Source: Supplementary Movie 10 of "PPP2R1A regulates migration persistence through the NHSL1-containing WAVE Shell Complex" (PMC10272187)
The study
The authors ask how PPP2R1A, a scaffold subunit of the PP2A phosphatase, and NHSL1, a Nance-Horan Syndrome family protein, relate to the WAVE complex and to cell migration. They use human cell lines, proteomics and migration assays.

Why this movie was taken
It tests directed migration along a surface gradient of fibronectin (haptotaxis). MCF10A human mammary epithelial cells were transfected with siRNA pools and seeded on a photopatterned fibronectin gradient. There are four panels: non-targeting control (si CTRL, top left), si PPP2R1A (top right), si NHSL1 (bottom left) and both siRNAs (bottom right). The wedge labelled Fibronectin in the first panel marks the gradient; its wide end, at the top, presumably means more fibronectin. Images are unlabelled transmitted light (they look like phase contrast), 10x objective. Red lines are tracks of individual cells; not every cell is tracked. One frame every 10 min; the printed clock runs from 00:00 to 11:50 h. Scale bar 40 µm.

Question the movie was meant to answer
How do cells in each of the four conditions move relative to the fibronectin gradient?

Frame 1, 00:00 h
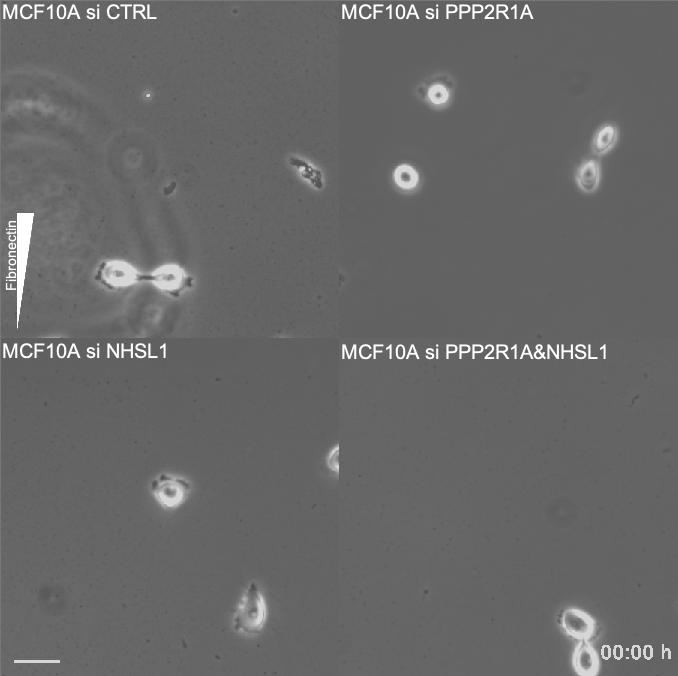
Single MCF10A mammary epithelial cells are about to read a fibronectin gradient bound to the surface. In other migrating cells, integrins grip fibronectin and signal to Rac, which activates the WAVE complex. WAVE turns on Arp2/3, whose branched actin pushes out a lamellipodium. Haptotaxis requires more adhesion and protrusion on the fibronectin-rich side, and enough persistence to hold that direction. Depleting the PP2A scaffold PPP2R1A, the WAVE-linked protein NHSL1, or both asks whether either protein is needed for moving, for keeping a heading or for sensing the gradient, which are separable abilities.

At the start, most cells are barely spread: they are compact and tall, hence their strong phase halos. Protrusion has nonetheless begun. The two control cells extend thin, dark, ruffle-like edges mainly on their outer sides, away from the narrow bridge joining them; they may be daughters finishing division, though a single frame cannot show this. One NHSL1-depleted cell carries a similar rim on its fibronectin-rich side, and another is teardrop-shaped, pointing up the gradient. The PPP2R1A-depleted cells are mostly round, two of them paired, and the doubly depleted cells form a pair near the low-fibronectin end. No tracks exist yet, so these shapes hint at polarity but do not show directed migration.

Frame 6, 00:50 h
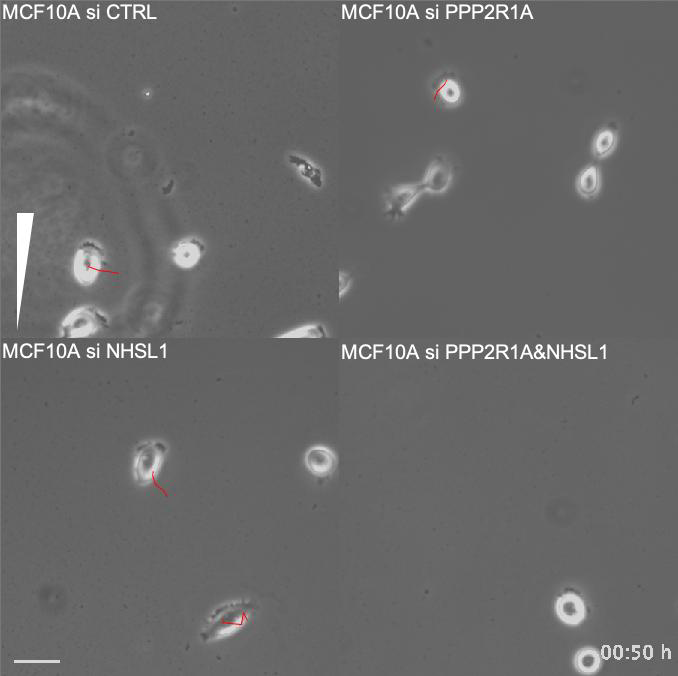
Cells in several panels have freed themselves from partners and begun to migrate, but heading up the gradient is not yet general. The control pair's bridge is gone by 00:10, which fits late daughter separation. One partner first crawls sideways, away from the other, for roughly 25 µm, and both now ruffle on their fibronectin-rich sides. This suggests that lamellipodia are re-forming toward the gradient after an initial retreat from contact.

The upper NHSL1-depleted cell keeps its leading rim and moves obliquely up-gradient, so NHSL1 depletion has not blocked motility here. Its neighbour loses its teardrop polarity, protrudes on several sides, then turns sideways, so that early hint did not predict its path.

One round PPP2R1A-depleted cell was probably mitotic rather than poorly spread: it becomes two by 00:10, and the daughters flatten and pull apart on a thin bridge. The tracked cell above moves only a little. The doubly depleted pair separates but stays near its starting place.

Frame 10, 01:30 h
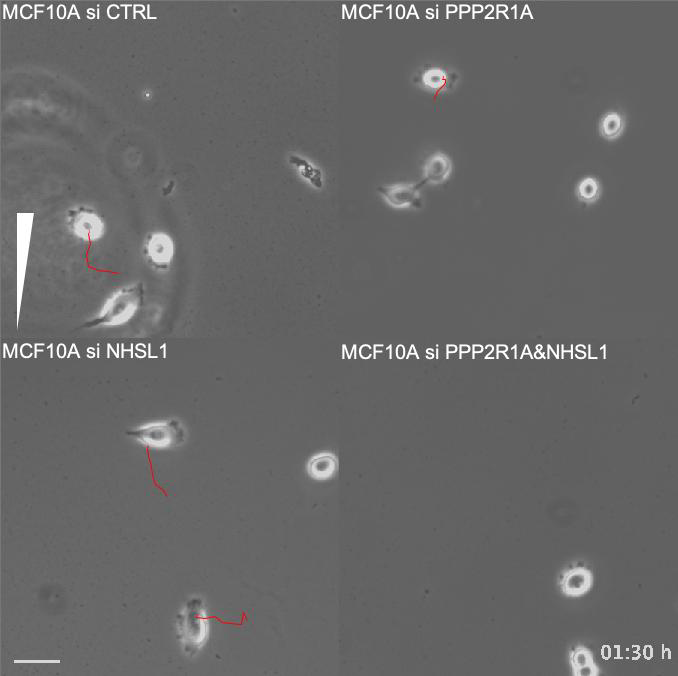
The control cell now turns its protrusion into directed movement: after its sideways start it bends up the gradient and advances about 30 µm in 40 min behind ruffles on its fibronectin-rich side. Its former partner loses that polarity, its ruffles shifting from the up-gradient edge to the opposite side, so the cue biases control cells without locking them in. A third control cell climbs obliquely, with a ruffling front and a long tail still stuck behind.

The upper NHSL1-depleted cell also climbs, but its broad front splits into two lateral lobes. One thins into a tail and the other becomes the front, turning the cell sideways, probably through competition between protrusions.

The PPP2R1A-depleted daughters draw together and part again, still tethered, while the other pair loses its link by 01:20. The tracked cell shifts only slightly, with protrusions on opposite sides.

The upper doubly depleted cell now moves roughly 25 µm up-gradient, so double depletion does not abolish motility. The lower one appears to divide at 01:00.

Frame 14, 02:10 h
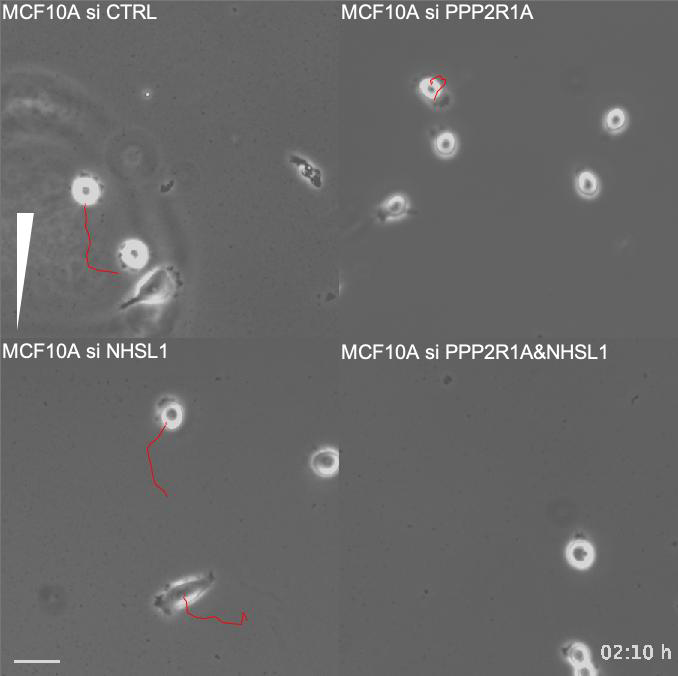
Contact redirects two control cells while a third, left alone, keeps climbing. The tracked cell advances another 30 µm or so almost straight up-gradient, its rim ruffles repeatedly re-forming toward fibronectin. Below it, the tailed cell runs into the tracked cell's former partner at about 01:50. Both then ruffle on their free sides and part by 02:10, which resembles contact inhibition of locomotion, where contact probably suppresses local Rac-driven protrusion and briefly overrides the gradient.

The upper NHSL1-depleted cell retracts its tail by 01:40, then shifts protrusion from its side to its fibronectin-rich edge, so its sideways turn was temporary. The lower one gains roughly 25 µm up-gradient behind a broad front, which gives way to protrusions at opposite ends.

The PPP2R1A-depleted daughters lose their visible bridge by 02:00 and move apart, one upward. The tracked cell loops back toward its start, now protruding down-gradient: it moves but does not hold a heading. The upper doubly depleted cell climbs another 25 µm or so, so loss of direction is not yet evident there.

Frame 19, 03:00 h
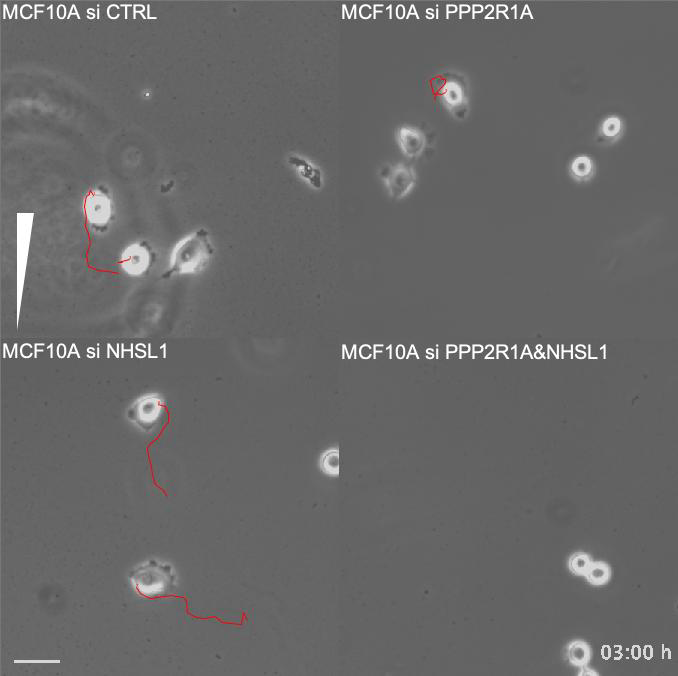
Mitosis and cell contact interrupt migration in this interval, and the control path shows that the gradient biases direction without dictating it. The tracked control cell stops climbing and reverses about 20 µm, ruffling first on its down-gradient side and finally at both ends. The tailed control cell, now free of its neighbour, travels roughly 40 µm obliquely up-gradient behind one stable ruffling front, while the partner only shuffles sideways.

Both NHSL1-depleted cells remain motile. The upper one stretches between opposing protrusions until the far lobe wins and swings it sideways. The lower one moves mainly sideways before rebuilding ruffles on its fibronectin-rich edge.

The tracked PPP2R1A-depleted cell nearly touches a daughter at 02:20; they then separate, perhaps through contact repulsion, and its track closes into a loop with little net gain.

The upper doubly depleted cell rounds, loses visible protrusions and becomes two by 03:00. Its stalled climb therefore reflects division, when cells typically dismantle adhesions, rather than evidence of failed gradient sensing.

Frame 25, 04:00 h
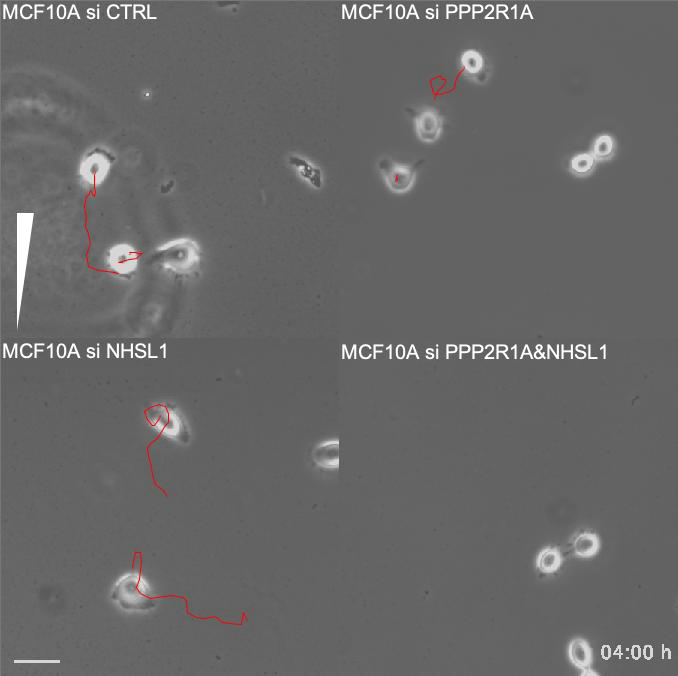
The tracked control cell resolves a contest between two opposed fronts in favour of fibronectin. It stretches along the gradient with ruffles at both ends, then by 03:40 releases its down-gradient end and shortens upward, gaining about 35 µm by 04:00. Its lone reversal was therefore temporary. Stronger adhesion or Rac-WAVE activity at the richer end could explain this, though neither is visible. The other two control cells touch at 03:20, separate, then protrude toward each other again, gaining little height.

NHSL1-depleted cells still protrude and move but lose ground: the upper one curls down-gradient into a loop, while the lower one climbs about 25 µm, then turns back behind a broad down-gradient ruffle.

The tracked PPP2R1A-depleted cell exits its loop and advances about 30 µm obliquely up-gradient, so the looping was not a fixed loss of direction. One daughter below also climbs; its sister barely moves.

The doubly depleted daughters spread and draw apart by 03:40, but a thin bridge still ties them at 04:00, so their abscission is unfinished. Although tethered, one regains upward ground.

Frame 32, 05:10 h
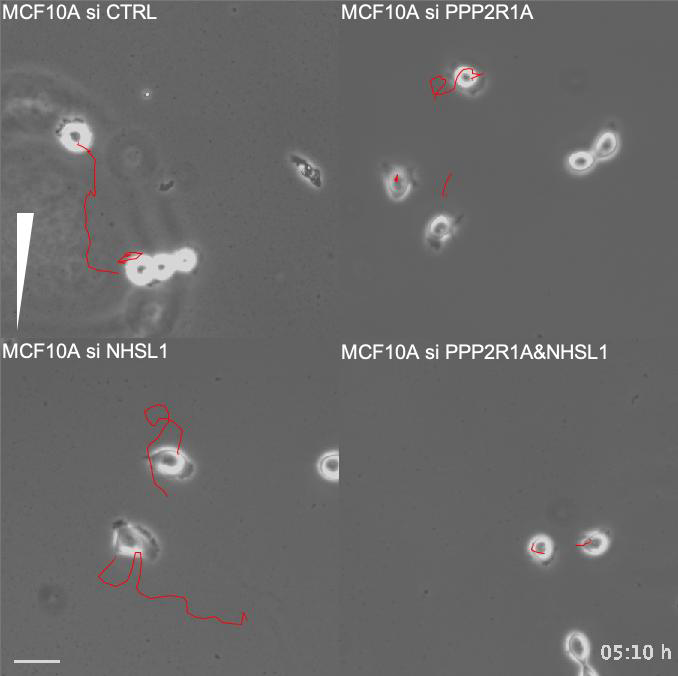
The up-gradient bias persists in the tracked control cell, but mitosis halts its neighbour. The tracked cell climbs about 30 µm obliquely behind ruffles on its fibronectin-rich side. The neighbour first spreads with broad ruffles toward the poorer end, then withdraws them, rounds from 04:40 and becomes two by 05:10. The former partner, ruffling toward the rounded cell at 05:00, ends up touching a daughter.

The freest downhill run is in a PPP2R1A-depleted cell: the daughter that had climbed reverses and travels roughly 90 µm down-gradient, so it has speed and persistence but not the expected direction. The tracked cell also slips back, while the other daughter mostly reshapes in place.

The NHSL1-depleted cells diverge: the upper one loses about 35 µm, whereas the lower stretches between opposed ruffling fronts, swings sideways and then gains about 45 µm upward.

The doubly depleted daughters repeatedly close up and part, and a narrow neck still joins them until about 04:40; only afterwards are they free. Their small net climb could therefore reflect this late tether and sibling contact, not only impaired sensing.

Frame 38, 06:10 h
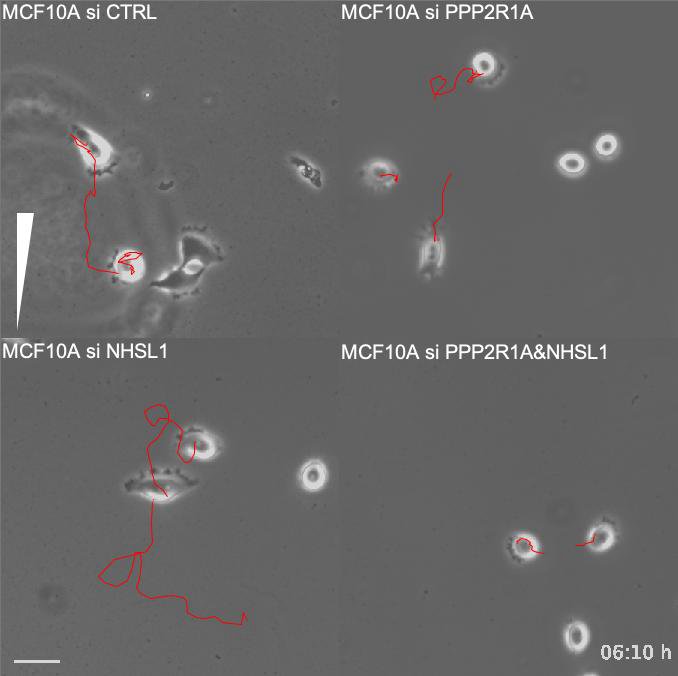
Gradient following is now clearest in an NHSL1-depleted cell, while the tracked control cell temporarily loses ground. The lower NHSL1-depleted cell climbs nearly 50 µm, broadening into a wide ruffling front across the gradient, so depletion leaves it able to build and steer a persistent lamellipodium, though residual NHSL1 cannot be excluded. It comes close to the upper cell at about 05:40. That cell then turns from its descent and climbs away obliquely; contact repulsion may have helped the gradient reorient it.

The tracked control cell slips back roughly 20 µm and stretches between ruffles at opposite ends. Its neighbour's daughters flatten within 10 min, consistent with rapid post-mitotic adhesion, then pull away from the former partner by 06:10, but remain joined to each other.

The descending PPP2R1A-depleted daughter gains another 20 µm downward but now ruffles at both ends; its sister moves sideways, while the tracked cell climbs modestly. The doubly depleted daughters separate further, mostly sideways. Free of contact, they still barely climb, so sibling contact alone explains less.

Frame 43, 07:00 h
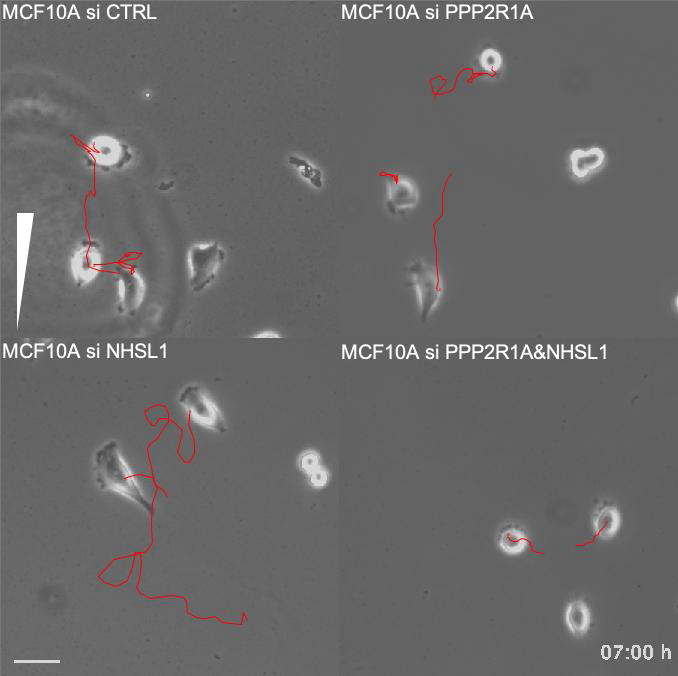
Contact between the two NHSL1-depleted cells now steers both. They touch from about 06:20 and separate by 06:40. The upper cell climbs about 30 µm and keeps a ruffling edge toward the fibronectin. The lower one loses its up-gradient front, protrudes on its free side and moves some 40 µm sideways, then fans out obliquely upward with a long, trailing tail. This again resembles contact inhibition of locomotion, so these cells can still repolarise. An untracked neighbour divides by 07:00.

The control daughters' bridge thins and is gone by 06:40. One moves toward the former partner, which runs about 38 µm sideways and then ruffles up-gradient; the tracked cell gains no height.

In the untracked PPP2R1A-depleted pair, one cell rounds by 06:20 and becomes two by 06:40; the daughters and the undivided partner then pack into a compact trio. The descending daughter drops another 30 µm or so, but ends tapered below and ruffled above, perhaps a polarity reversal. Its sister also drifts down, while the tracked cell rounds and loses its ruffles, which could precede mitosis.

The doubly depleted daughters inch upward, 10–15 µm at most: slow, but not blind to direction on this evidence.

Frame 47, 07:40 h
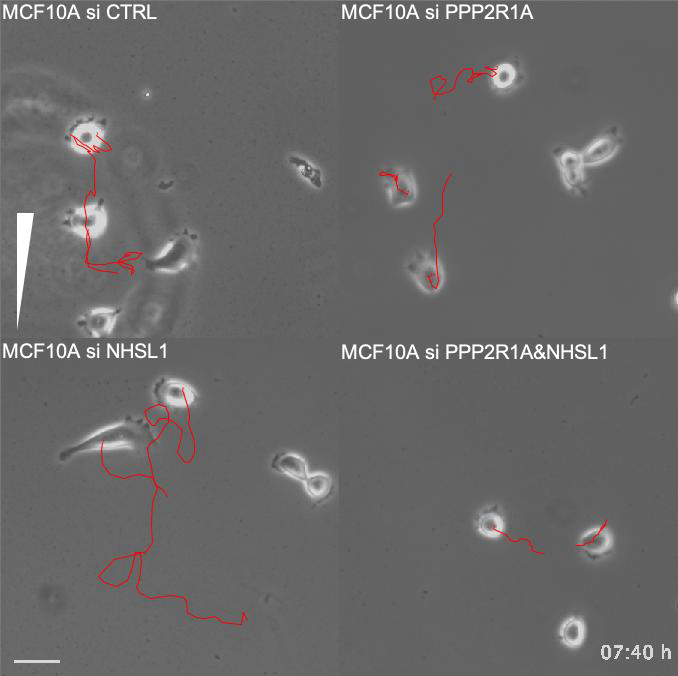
Freed from its neighbour, the former partner in the control panel now follows the gradient well: it climbs about 38 µm behind ruffles renewed on its fibronectin-rich edge, until by 07:40 they sit at opposed sides. The daughter that nearly touched it runs obliquely down-gradient, so proximity probably outweighed fibronectin. The tracked control cell swings sideways, then re-forms its upward front, gaining only 10–15 µm.

The lower NHSL1-depleted cell releases its trailing tail by 07:10 and climbs some 30 µm, but its front then veers sideways toward the upper cell, leaving a new tail.

The descending PPP2R1A-depleted daughter withdraws its lower tip and edges upward, supporting the suspected polarity reversal; its heading was persistent, not fixed. The rounded tracked cell has not divided: it re-extends a thin rim and slips down, so mitosis now looks less likely.

The doubly depleted daughters diverge, one climbing obliquely behind an upper rim, the other reversing about 20 µm.

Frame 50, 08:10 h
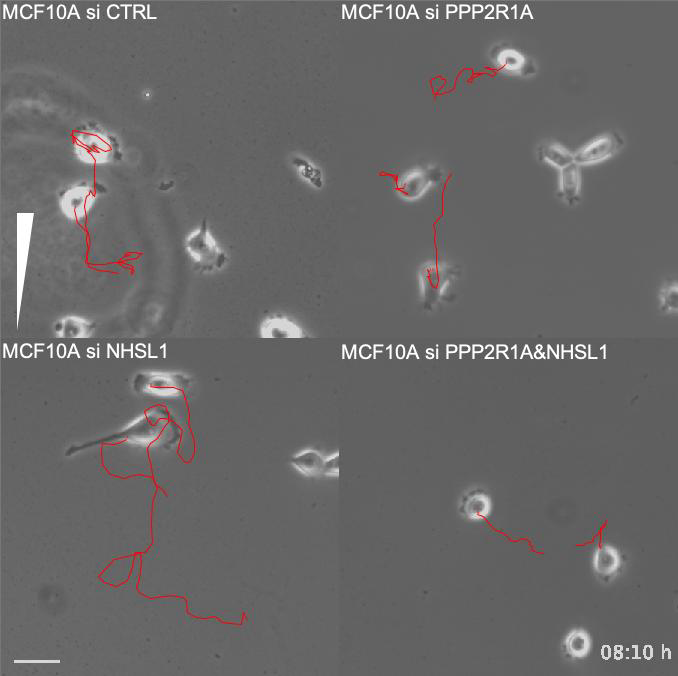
Neighbours and the gradient keep competing, and no condition moves uniformly up-gradient. The control former partner climbs another 15–20 µm obliquely, its ruffles renewed on the fibronectin-rich side, bringing it close below the tracked cell. That cell stretches sideways between opposed ruffles at 08:00 and closes a small loop with no net gain.

In the NHSL1 panel, the lower cell extends its front toward the upper cell by 07:50, its tail still stuck, and advances mainly sideways. The upper cell moves only about 15 µm sideways, then stretches across the gradient. Their apparent contact could explain this, as could two fronts competing.

The rounded PPP2R1A-depleted cell climbs about 13 µm and ruffles again without dividing. The formerly descending daughter now protrudes on several sides, so its reversal has not become a new heading. The trio formed by the 06:40 siblings and the undivided partner spreads into a star, each cell ruffling at its free tip, as contact probably confines protrusion outward. These new PPP2R1A-depleted daughters can therefore respread after mitosis.

The doubly depleted daughters still diverge: one climbs obliquely behind its rim, while the other descends about 17 µm.

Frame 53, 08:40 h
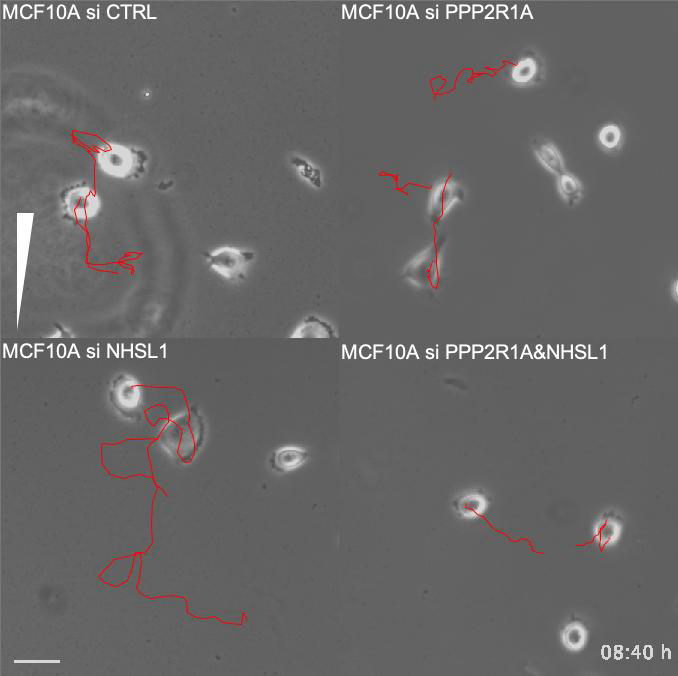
The two NHSL1-depleted cells now polarise away from each other and part, which strengthens the case for contact-guided repolarisation, with neither heading straight up the gradient. The upper one keeps its far-side front, lets go at its rear and moves about 30 µm sideways, becoming compact. The lower one builds a broad ruffling front on the opposite flank, and its long tail finally detaches by 08:40.

The tracked control cell, crowded from below, runs some 25 µm obliquely down-gradient behind side-facing ruffles. The former partner stays put while its ruffles shift around the rim, so protrusion without a stable front yields no travel. The nearby daughter moves off sideways and slightly down.

The two PPP2R1A-depleted sisters converge, one moving about 30 µm sideways and the other upward, and by 08:40 nearly touch. One of the three joined cells detaches within 10 min and rounds, possibly for mitosis.

The descending doubly depleted cell reverses and climbs about 25 µm behind upper ruffles; its partner stalls.

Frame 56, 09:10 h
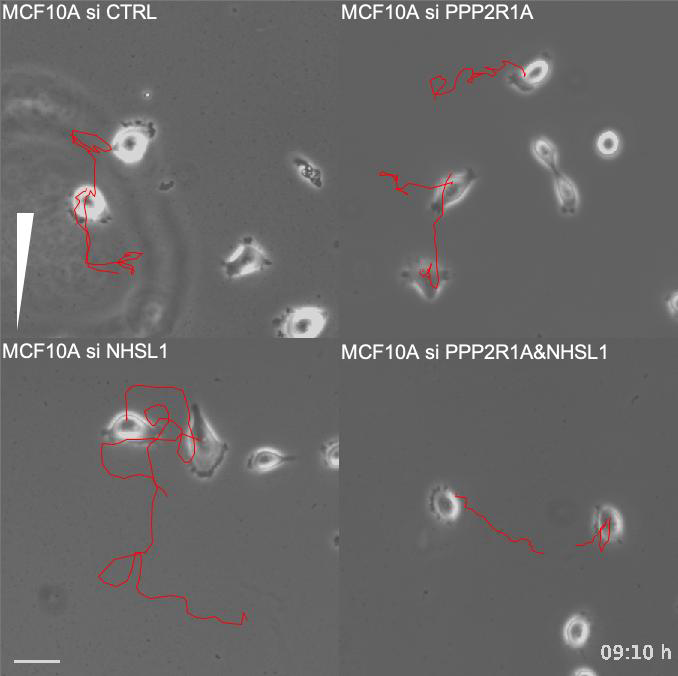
One control cell recovers an up-gradient heading while both NHSL1-depleted cells drift away from fibronectin after parting, so repolarisation away from a neighbour outlasts contact. The upper NHSL1-depleted cell stretches between opposed protrusions, then drops about 30 µm and ruffles on its lower side. The lower one spreads into a crescent along the gradient and swings roughly 20 µm sideways behind a broad front facing partly down-gradient, leaving a thin upper tail. Protrusion is robust; its placement is not set by fibronectin here.

The tracked control cell moves ruffles from its flank to its fibronectin-rich edge and turns obliquely upward by about 18 µm. The former partner gains no ground as its ruffles shift down-gradient.

The PPP2R1A-depleted sisters separate by 08:50; the upper elongates obliquely upward, the lower protrudes on several sides. The rounded cell nearby has not divided, so mitosis remains unproven.

The doubly depleted cells swap roles: the stalled one ruffles sideways and travels about 25 µm almost across the gradient, while the climber nearly stops.

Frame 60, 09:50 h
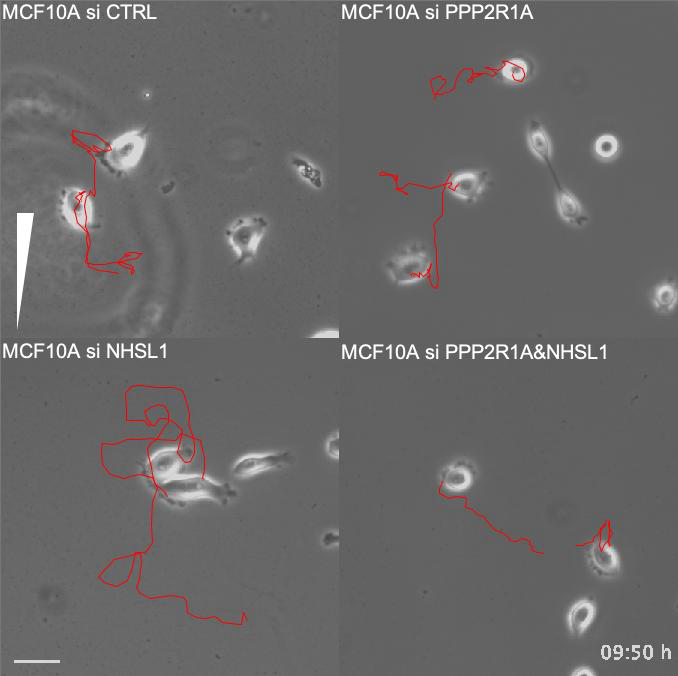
Contact no longer drives the two NHSL1-depleted cells apart. The crescent-shaped one retracts its upper tail by 09:20 and drops roughly 40 µm behind a broad front. The other follows obliquely down-gradient, meets it by about 09:30, and the two stay side by side through 09:50, ruffling mainly on free edges. Contact may still restrict where they protrude, but the repolarisation I described at 09:10 was not lasting: they have come back together.

The two tracked control cells gain no height as their ruffles shift downward or sideways. The untracked daughter stretches along the gradient between opposed ruffles, then withdraws its lower end and ends about 20 µm higher, the same contest the tracked cell resolved earlier.

The uppermost tracked PPP2R1A-depleted cell rounds and drifts sideways; two joined cells pull apart on a lengthening bridge. The previously rounded cell remains undivided.

The doubly depleted cells split: one climbs over 20 µm, while the other descends about 30 µm, ruffling at its lower side.

